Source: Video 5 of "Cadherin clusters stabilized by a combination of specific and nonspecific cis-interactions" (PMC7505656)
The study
The authors tether purified E-cadherin extracellular domains, wild-type or a mutant of the lateral (cis) binding site, to artificial fluid lipid bilayers. They follow single molecules by FRET and tracking, and use simulations, to study how the proteins interact side by side in one membrane. There are no cells in these samples.

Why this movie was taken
It is the lipid tracer control, used to characterise lipid movement in the bilayer itself. The methods describe a DOPC/DGS-NTA bilayer containing a small fraction of the fluorescent lipid DOPE-LR (lissamine rhodamine B), apparently with no E-cadherin added. Bright spots on the dark background are signal from this dye. Imaging was by prism-based TIRF with 532 nm excitation, 50 ms per acquisition, in a single channel without the beam splitter used for FRET. If needed, the field was first photobleached until spots were sparse enough to track singly. Full movies lasted 5 min; this is a segment whose length is not stated, and many file frames are repeats. Scale bar 10 µm.

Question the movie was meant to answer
How do individual labelled lipids move within the supported bilayer?

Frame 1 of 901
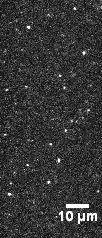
The bilayer is a fluid sheet of unlabelled lipid, in which a few fluorescent DOPE-LR molecules act as tracers. DOPC has unsaturated, loosely packed tails, so at room temperature its lipids should constantly swap places with their neighbours, driven only by thermal motion. DGS-NTA carries the nickel-chelating headgroup that, in the protein experiments, would hold His-tagged E-cadherin ectodomains. Here there is apparently no cadherin, so the tracers report the membrane's own mobility, the baseline against which slowing of the protein by cis interactions can be judged. In other supported DOPC bilayers, lipids diffuse at roughly 1 to a few µm²/s, with the lower leaflet sometimes slowed by the glass.

At this moment the tracers are sparse enough to follow singly: some two dozen clear spots lie scattered, mostly several micrometres apart, with no obvious patches or domains. They differ in brightness. The dimmer, more diffuse ones may be lipids that moved during the 50 ms exposure, while the brightest could be slow or trapped lipids, or more than one dye together. One frame cannot separate these, nor show motion. Later frames should reveal whether the tracers wander randomly, stay pinned at defects, or vanish by bleaching.

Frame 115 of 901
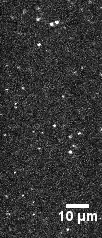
The bilayer is fluid, and most DOPE-LR lipids diffuse freely through it. Followed from image to image, the mobile tracers spread at roughly 1.5–2 µm²/s without a shared direction, which argues against flow or drift. The rate assumes that the 50 ms images followed one another without gaps. In a DOPC bilayer on silica, others measured about 1.95 µm²/s in the outer leaflet and 0.23 in the glass-facing one [PMC12087848], so these tracers behave like outer-leaflet lipids.

A minority are immobile, jittering by only about 0.2 µm. Several dim to moderately bright tracers along one side keep their positions throughout. Another, near the middle, moves about 2.5 µm in the first few images and then stays: a mobile lipid being caught. Adsorption to glass or bilayer defects could cause this. Other stationary tracers vanish, by bleaching, blinking or release. Mobile spots can be bright and pinned ones dim, so brightness alone does not mark trapping.

One streak about 5 µm long lasts a single image. A free lipid covers well under 1 µm in that time, so it is probably several neighbouring dyes or a moving lipid particle. Tracer number stays similar, so arrivals roughly offset losses.

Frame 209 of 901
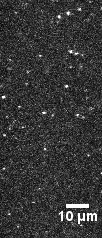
The bilayer stays fluid, and most DOPE-LR tracers move on without a shared direction, while a minority stall for varying times. The bright tracer that was the right-hand member of the adjacent pair near the upper edge holds its place for most of the interval, then goes. Two other bright tracers, one near the middle, stay fixed and then vanish; the middle one leaves no mobile spot beside it, which leans toward bleaching or blinking. Another bright spot appears abruptly in the upper half and is still in place, beside a newly arrived neighbour. Immobilisation therefore ends by escape or by loss of the dye. Two of the long-lived spots along one side are also lost by the end.

In the lower middle, what looks like one tracer ranges over about 3–4 µm in roughly 3 s, at about 1–1.3 µm²/s. That is only somewhat below the other mobile lipids, so it is neither pinned nor clearly confined. Repeated brief capture could explain the modest slowing.

Because no cadherin is apparently present, brief stalling alone in the protein experiments would not prove cis binding. Tracer number shows no clear fall, so lipids probably keep entering from the surrounding membrane.

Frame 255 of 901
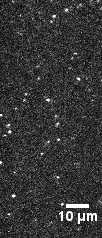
The bilayer still carries a mostly mobile lipid population, with a separate trapped minority. Most bright DOPE-LR tracers change place without a common heading. Three tracers along one side barely shift throughout. Two new sites fill and keep their tracers to the end: one near the upper edge, early, and one in the lower half, late. The lower-half tracer appears at full brightness within one image, with no mobile tracer close by just before, so it may have come out of a dark state, landed from solution or arrived from several micrometres away. The sites are far apart, so trapping is not confined to one damaged patch.

Tracers left of centre that shift by about 1–2 µm back and forth are not slow: over the fraction of a second involved, an ordinary DOPC lipid at about 2 µm²/s wanders by just that much, and little net travel can arise by chance.

A tracer in the upper half stays put while its brightness falls to about half and fluctuates, suggesting dye blinking or partial quenching. Tracer number remains similar.

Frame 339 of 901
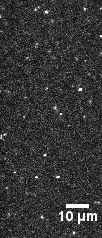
The bilayer remains fluid around a few persistent traps, so local pinning does not mean that the membrane as a whole has stiffened. Most bright DOPE-LR lipids move on without a shared heading, as thermal diffusion predicts. The lower-half site filled earlier keeps its tracer throughout at steady brightness, as does a site near the left edge that shows only slight jitter. Two long-lived dim sites farther down the left side also hold, one flickering out late. Near the upper edge, a tracer holds its place until late and then dims, by the start of release, a blink or partial loss of dye, while from the first third of the interval another site nearby is occupied without a break.

What looks like one lipid in the lower middle ranges over about 4 µm in under 3 s, at a little over 1 µm²/s. It is mobile, somewhat below the typical free lipid, and not held within a small area.

Trapped lipids stay within about 0.25 µm, whereas mobile ones usually pass 1 µm within a fifth of a second. The bilayer's mobility is therefore better described by two states than by one average. Overall tracer number shows no clear decline.

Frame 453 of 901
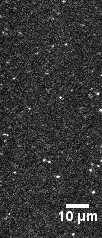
The bilayer stays fluid, and a trapped DOPE-LR lipid is seen to escape. Near the upper edge, a bright tracer barely moves for about 3 s, then steps away at undiminished brightness and in under a second is about 5 µm from its old place. This is release rather than bleaching, because a tracer of matching brightness can be followed outward from the site. Its dimmer fixed neighbour is lost within a few images with nothing moving nearby, which leans toward bleaching or blinking.

In the lower middle, an apparent single tracer drifts about 4–5 µm sideways and partly returns. Its spread, about 1.3 µm²/s, is only a little below that of other free lipids, so ordinary diffusion with perhaps some brief captures explains it.

One lower-half site stays occupied, dimming partway and recovering in place, and another persists near the bottom edge. The left-edge site flickers early and brightens again, with neighbours changing around it, so blinking or overlap with passing dyes is plausible. Most other lipids move on, and tracer number remains similar.

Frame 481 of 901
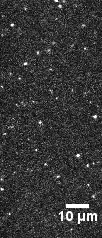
Free lipids are being caught while others are released, so trapped and mobile DOPE-LR pools exchange within the same fluid bilayer. In the lower half, what looks like one bright tracer moves about 2 µm and then stays fixed, and another left of centre has been fixed for most of the interval. In the upper left, a bright fixed spot appears about 4 µm from the nearest bright mobile tracer of the image before. A free lipid covers about 1 µm in that time, so this is probably a different molecule that landed or lit up there rather than that tracer being caught.

Release is clearest near the bottom edge: the long-held tracer leaves its site late and shifts by about 1–1.5 µm over successive images. It looks dimmer once free, perhaps because motion during the exposure spreads its light.

A bright tracer wanders to within about 2 µm of the persistent lower-half site and is then lost, while the site stays occupied: pinning is local and need not hold passing lipids. Toward the right edge, tracers moving in steps under about 2 µm are diffusing at ordinary rates. Most others move on without common direction.

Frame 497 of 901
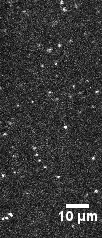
Trapping in the bilayer ends by dye loss or by release, and two recently fixed DOPE-LR tracers show what may be one of each. The bright one in the upper left, immobile and steady, is lost between images with no mobile neighbour to account for it, after staying for less than a second in all; bleaching, blinking or desorption from the glass fits better than sideways escape. The one in the lower half stays put and dims, then fainter spots appear about 1.5–2 µm away, which suggests release, though replacement is possible.

Other sites last longer: the lower-half site, the left-edge site and one left of centre barely shift throughout. A tracer near the right edge travels about 2 µm in half a second, as an ordinary free lipid does.

Near the bottom left, a dim tracer stays fixed while brighter mobile ones pass close by, finally forming with it a row about 4 µm long in a single image. A lipid diffusing at about 2 µm²/s would cover well under 2 µm in 50 ms, so several dyes happening to meet around the fixed one explain the row best. Most other lipids move on without common direction.

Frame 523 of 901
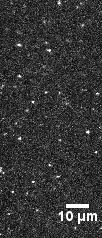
The bottom-left row of DOPE-LR dyes comes apart at once. The fixed, dim tracer remains throughout, while a brighter mobile neighbour stays within about 2 µm for roughly half a second and is then lost. The row was therefore several dyes meeting around a fixed one rather than one moving particle.

Toward the right edge, in the lower half, an apparent single tracer moves about 3 µm, then holds for the rest of the interval. This fits capture of a free lipid at a defect or by the glass, although a second spot close by makes its identity uncertain. A dim tracer near the left edge, fixed until then, drops out in the last two images; a blink is as likely as release or bleaching. Another, in the lower half, drifts about 2 µm in small steps without stopping. Over nearly a second that is within the range of free diffusion, so moving little in a few images need not mean trapping.

A second upper-half site fills early and joins one already held there, and the established lower-half and left-of-centre sites stay occupied throughout. Most other tracers move on, so the surrounding bilayer remains fluid.

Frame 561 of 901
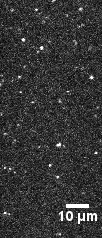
The bilayer's free and trapped lipids differ sharply in how far they go. In the lower half, an apparent single DOPE-LR tracer drifts about 2 µm sideways in small steps, then comes back, never stopping for long. A brighter one nearby takes steps of about 1 µm or less with changing direction. At roughly 1.3–1.6 µm²/s both are slightly below the typical mobile lipid, and such unbiased wandering over about a second needs no special drag or trap.

Trapped tracers stay within about 0.1–0.25 µm. The recently captured one toward the right edge stays held throughout, as do the left-of-centre, left-edge and established lower-half sites, and one in the upper half. The left-edge tracer flickers in brightness without being lost. A second upper-half tracer, held for about 3 s in all, disappears near the end, by escape or bleaching. A dim site in the lower left stays occupied apart from flicker.

At the bottom left, a brighter tracer again lingers within about 2 µm of the fixed dim one. A free lipid can stay that close for half a second by chance, so no slow patch need surround the trap. Most others move on without shared direction.

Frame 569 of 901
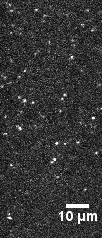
Mobile DOPE-LR lipids keep exchanging across the fluid bilayer while traps hold the same sites. The tracers near the upper edge, near the left edge, left of centre and recently caught toward the right edge barely shift. The established lower-half site also stays occupied; it looks dimmer only in the last image, which is too brief to mean more than a flicker.

Two bright tracers in the upper half, one toward the right edge, hold almost still for most of this quarter-second and then vanish with no obvious neighbour to account for them, by bleaching, blinking or escape. A dimmer one in mid-field shifts by about 2 µm, as a free lipid may in that time, so it was probably never trapped.

In the lower half, an elongated bright signal becomes compact within about 1 µm, perhaps as overlapping dyes separate or one is lost, and a nearby tracer takes steps of about 1 µm or more, as free diffusion predicts. At the bottom left, a bright tracer again passes within about 2 µm of the dim fixed one. So short a visit says nothing about slowing there.

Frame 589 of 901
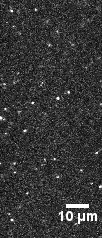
The bilayer's free DOPE-LR lipids move independently of their neighbours. In mid-field, two mobile tracers take steps of up to about 2 µm, yet their separation varies between about 2 and 5 µm, so no stable complex holds them together. Both spread at about 2.5 µm²/s, typical for a lipid in a fluid DOPC bilayer. The tracer trapped left of centre hardly shifts. A bright neighbour nearly holds for under half a second, moves off, dims and is lost, leaving that site occupied.

Another tracer, farther left in the lower half, moves about 2.5 µm, then nearly stops, which fits late capture. Near the upper edge, a bright arrival stays fixed for about a third of a second before escaping or bleaching, while a dimmer trapped tracer beside it holds its brightness throughout. The established lower-half tracer is equally steady, as expected of one dye that stays put rather than a site repeatedly refilled.

The bottom-left fixed tracer stays mostly without its bright companion, until one appears about 3 µm away, so nothing there holds passing lipids. Most others still disperse without shared direction.

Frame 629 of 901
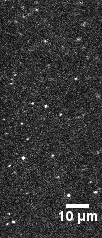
The bilayer's two mobile mid-field DOPE-LR lipids separate, which rules out a lasting complex between them. Their paths carry them roughly 6–7 µm each in diverging directions within about 1.3 s, widening the gap from about 5 to 18 µm. Common flow cannot explain this. Independent free diffusion can: both spread at about 2.3–2.6 µm²/s, so no extra drag from the glass need be invoked.

Around them, traps persist: the left-of-centre, established lower-half, left-edge and one upper-edge site stay occupied throughout at nearly constant brightness. A second upper-edge tracer, farther left, dims partway, recovers and is then lost near the end. Other captures are short. A bright tracer in the upper left and another in the lower half each hold for about half a second and are then lost by escape or bleaching.

At the bottom left, a bright tracer stays near the fixed dim one but wanders about 3–5 µm from it, at the pace of a free lipid passing by. Most others still move on.

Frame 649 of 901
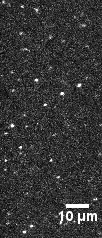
Long-lived traps in the bilayer also lose their signal: the left-of-centre DOPE-LR tracer, held for over 5 s, stays fixed at full brightness and then drops to nothing between one image and the next near the end. A second mid-field tracer to its right holds for under half a second, dims over its last images and vanishes. Bleaching, blinking or escape could explain either loss, though the abrupt step in the first fits a single dye. A bright tracer in the lower half stays put for most of the interval, then a dimmer spot lies several micrometres away, so release is possible but unproven.

Between these two mid-field sites, a bright tracer jitters within about 2 µm throughout. Its overall spread is that of a free lipid, so two thirds of a second near one place is probably chance.

Near the left edge, another moves roughly 3 µm toward a point in the lower half and then stops, staying fixed for the last images: probably a new capture. At the bottom left, the bright companion leaves while the dim tracer stays. The established lower-half and upper-edge sites stay occupied, and most other lipids move on without shared direction.

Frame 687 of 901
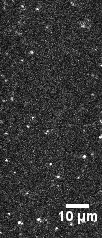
Random exchange and dye loss empty the middle of the bilayer of bright DOPE-LR tracers. One there wanders within a few micrometres, then only a faint spot lies nearby. Another to its upper left is replaced by a dimmer one about 1.5 µm off. Movement, bleaching or a new arrival could explain either. Clear tracers remain elsewhere, so this is probably a local fluctuation, not general depletion.

Free lipids keep wandering. One in the lower half moves about 2 µm sideways, pauses and nearly returns, a little more slowly than most. Another at the bottom left covers nearly 4 µm in about a second at the full free rate, while staying well away from the dim trapped tracer.

Two upper-edge sites, two along the left edge and the established lower-half site stay fixed to within about 0.2 µm, so these movements are not stage drift. A diffuse halo builds up around one dim upper-half tracer over a few images and peaks at the end. A vesicle touching or fusing with the bilayer there could release dye lipids that then spread, though several fast lipids passing would look similar.

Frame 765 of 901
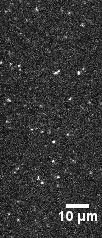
The bilayer's free lipids refill the middle of the field, confirming that its emptiness was a local fluctuation: bright DOPE-LR tracers cluster in the lower middle early on and soon scatter, and others occupy mid-field at the end.

One of the oldest traps loses its signal early here. A left-edge tracer fixed since the movie began, about 24 s if images were continuous, stays bright and then drops out between one image and the next and does not recover. The brighter left-edge tracer below it, recently captured, holds for about 3 s in all and is then also lost, by escape, bleaching or a long blink.

The established lower-half site holds its tracer to within a few tenths of a micrometre throughout, while an apparent single tracer about 5–7 µm away wanders over roughly 2 µm at somewhat under 1 µm²/s. Such a nearby fixed reference rules out stage drift; it is among the slowest lipids that still move, perhaps through repeated brief capture or drag from the glass.

The main upper-edge and bottom-left sites also stay occupied. The upper-half halo fades within a few images, leaving a dim spot, so it was transient. Most other tracers still disperse without shared direction.

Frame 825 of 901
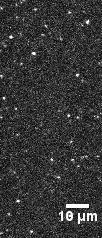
Free DOPE-LR lipids keep wandering independently in the fluid bilayer, while new traps fill. Toward the right edge, just above mid-field, an apparent bright tracer takes steps of up to about 2.7 µm and stays within about 4 µm over 2 s, spreading at nearly 2 µm²/s like an ordinary lipid. Another, some 10 µm away, moves about 2.5 µm sideways, then stops for about a third of a second, dims in place and disappears. Capture followed by bleaching or blinking fits this better than escape. A single dye should bleach abruptly, so two dyes or a blink during exposure are possible.

Beside the established lower-half trap, which still hardly shifts, its neighbour moves about 3 µm and largely returns, somewhat more slowly than most.

A second fixed tracer appears in the lower half, about 10 µm from the established one, and another near the bottom edge; both stay to the end of the interval. Two bright tracers in the upper half also arrive and hold still. The main upper-edge site keeps its position, as does the bottom-left tracer. New dyes still replace those that leave or bleach, and their number shows no clear fall.

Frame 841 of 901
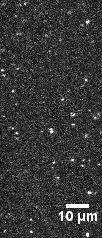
Traps in the bilayer hold some DOPE-LR lipids firmly while free ones beside them keep moving. The established lower-half tracer and the newer one about 10 µm from it barely shift. Four to five micrometres from the newer trap, an apparent single tracer moves about 2 µm, while another in the right half travels roughly 3.7 µm. A third, about 8 µm to the newer trap's left, steps about 1.3 µm, then nearly stalls. In half a second, a lipid at 2 µm²/s typically travels about 2 µm, so these paths are ordinary free diffusion beside fixed references.

Traps in the upper half end at different times. One bright tracer toward the right stays fixed throughout. Another bright one near the left edge holds for most of the interval, then goes, by escape or bleaching.

Mobile lipids refill mid-field. A bright signal with two lobes about 1 µm apart appears there only at the end, and nothing bright lay within several micrometres in the image before. Two wandering lipids could hardly have met so fast, so a particle or dyes landing from solution are possible. One appearance cannot show binding.

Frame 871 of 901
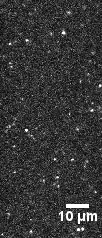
Fixed lipids are lost and caught again in the fluid bilayer. The bright DOPE-LR tracer fixed in the upper half holds for a few more images, dims and is gone. An equally bright spot then appears about 5 µm away, but only about 0.13 s later, when a free lipid would typically have covered about 1 µm, so it is probably another molecule and the loss may be escape or bleaching. In the upper left, a dimmer tracer becomes fixed early and mostly stays. At the bottom edge, another bright tracer moves about 1–2 µm and then shifts by 1 µm or less, at most a short pause. A second dye lies beside it only at the end, so binding cannot be inferred.

A mid-field tracer moves about 3 µm, while the newer lower-half trap, the established one below it and two bottom-edge tracers stay fixed, ruling out drift. The tracer about 8 µm to the left of the newer trap wanders within about 2 µm, somewhat more slowly than most.

The two-lobed mid-field signal splits into two spots about 3 µm apart in the next image and is then gone, giving no support to a lasting pair. Most others move on, so the membrane remains fluid.

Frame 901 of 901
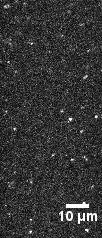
The bilayer ends the movie as it began: fluid, with trapped and free DOPE-LR lipids side by side. The established lower-half tracer, fixed for about 22 s, drops from full brightness to nothing between two images late in the interval, with no mobile spot beside it. The single step at steady brightness suggests that one dye, caught there all that time, bleached or went dark, although a jump away cannot be excluded. The newer lower-half trap above it and two bottom-edge tracers stay fixed, so no drift explains the motion around them. The long-held upper-edge tracer also fades out early on. A dim upper-left tracer disappears for one image and returns in place, suggesting a blink.

The bright bottom-edge tracer loses its companion and wanders roughly 3 µm, as a free lipid does, so the pair did not last. A mid-field tracer moves about 3 µm, then partly back.

Elsewhere, bright lipids still come and go without shared direction or clear depletion. This mixture of free and trapped lipids, apparently without cadherin, is the baseline for the protein experiments.

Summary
The bilayer is a fluid lipid sheet in which sparse DOPE-LR molecules report movement driven by thermal energy. The repeats in the file fit about 600 images, so the segment lasts about 30 s if they followed each other at the stated 50 ms. Spots number about 40–50 per image throughout, with no decline, so arrivals offset losses.

Two states stand out. Most tracers diffuse freely at about 2 µm²/s without a shared direction. About 15% of detected spots are trapped and jitter by only 0.1–0.25 µm. One dim bottom-left site is occupied for the whole movie. A left-edge tracer lasts from frame 1 to 715, one in the lower half from 243 to 891, and a newer lower-half one from 809 to the end. Most other traps last from half a second to a few seconds. Many end in one step.

Tracers that seem to creep in steps of 1–2 µm over a few images are mostly free lipids sampled over 0.1–0.2 s. The two that separated to about 18 µm by frame 629 both spread at about 2.3–2.6 µm²/s. Mid-field emptied of bright tracers at 687 and refilled by 765, so the loss was local.

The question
Largely answered. Individual labelled lipids move by unbiased free diffusion at about 2 µm²/s, interrupted for a minority by immobile periods. In a DOPC bilayer on silica, others found 1.95 µm²/s in the outer leaflet and 0.23 in the glass-facing one [PMC12087848]. The mobile lipids here match the former.

Traps exchange with free lipids. Release is seen after 429 and after 469, and capture in the first images and at 647. Of 37 firmly held tracers that were lost, 12 left a mobile spot within 2 µm in the next image, against 1 in a mid-hold check. The rest may have bleached, blinked or left the surface. Fixed tracers at 687, 765 and 871 rule out stage drift.

The rate depends on the images being continuous, and linking favours slower and brighter tracers. The movie cannot show which leaflet a lipid is in. The authors' full 5 min records would be needed for trap lifetimes.

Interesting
1. Some traps hold one dye at steady brightness for about 20 s, then lose it in one step (715, 891). They could be lipids adsorbed to glass, caught at defects, or fluorescent contamination. The persistence is certain, its cause is not. Vary the laser power: bleaching would shorten the holds, escape would not.

2. A slow leaflet population near 0.2 µm²/s is not obvious. Most tracks with intermediate rates are tracers that spend time at a trap, although one lower-middle tracer moves at about 1–1.3 µm²/s for most of the movie. Glass-side lipids may be missing, coupled to the outer leaflet, or among the trapped spots. Repeat with an NBD lipid and dithionite, which quenches outer-leaflet NBD in liposomes [PMC13495605], and see which state remains.

3. Several very bright immobile spots appear and vanish within about a second with no mobile neighbour (471–491, 299–315), and a two-lobed signal does so within 0.1 s at 841. A diffuse halo builds and fades around an upper-half tracer at 679–695. Dye or vesicles landing from solution could explain these, with low confidence. Thorough washing, compared with added labelled vesicles, would test this.

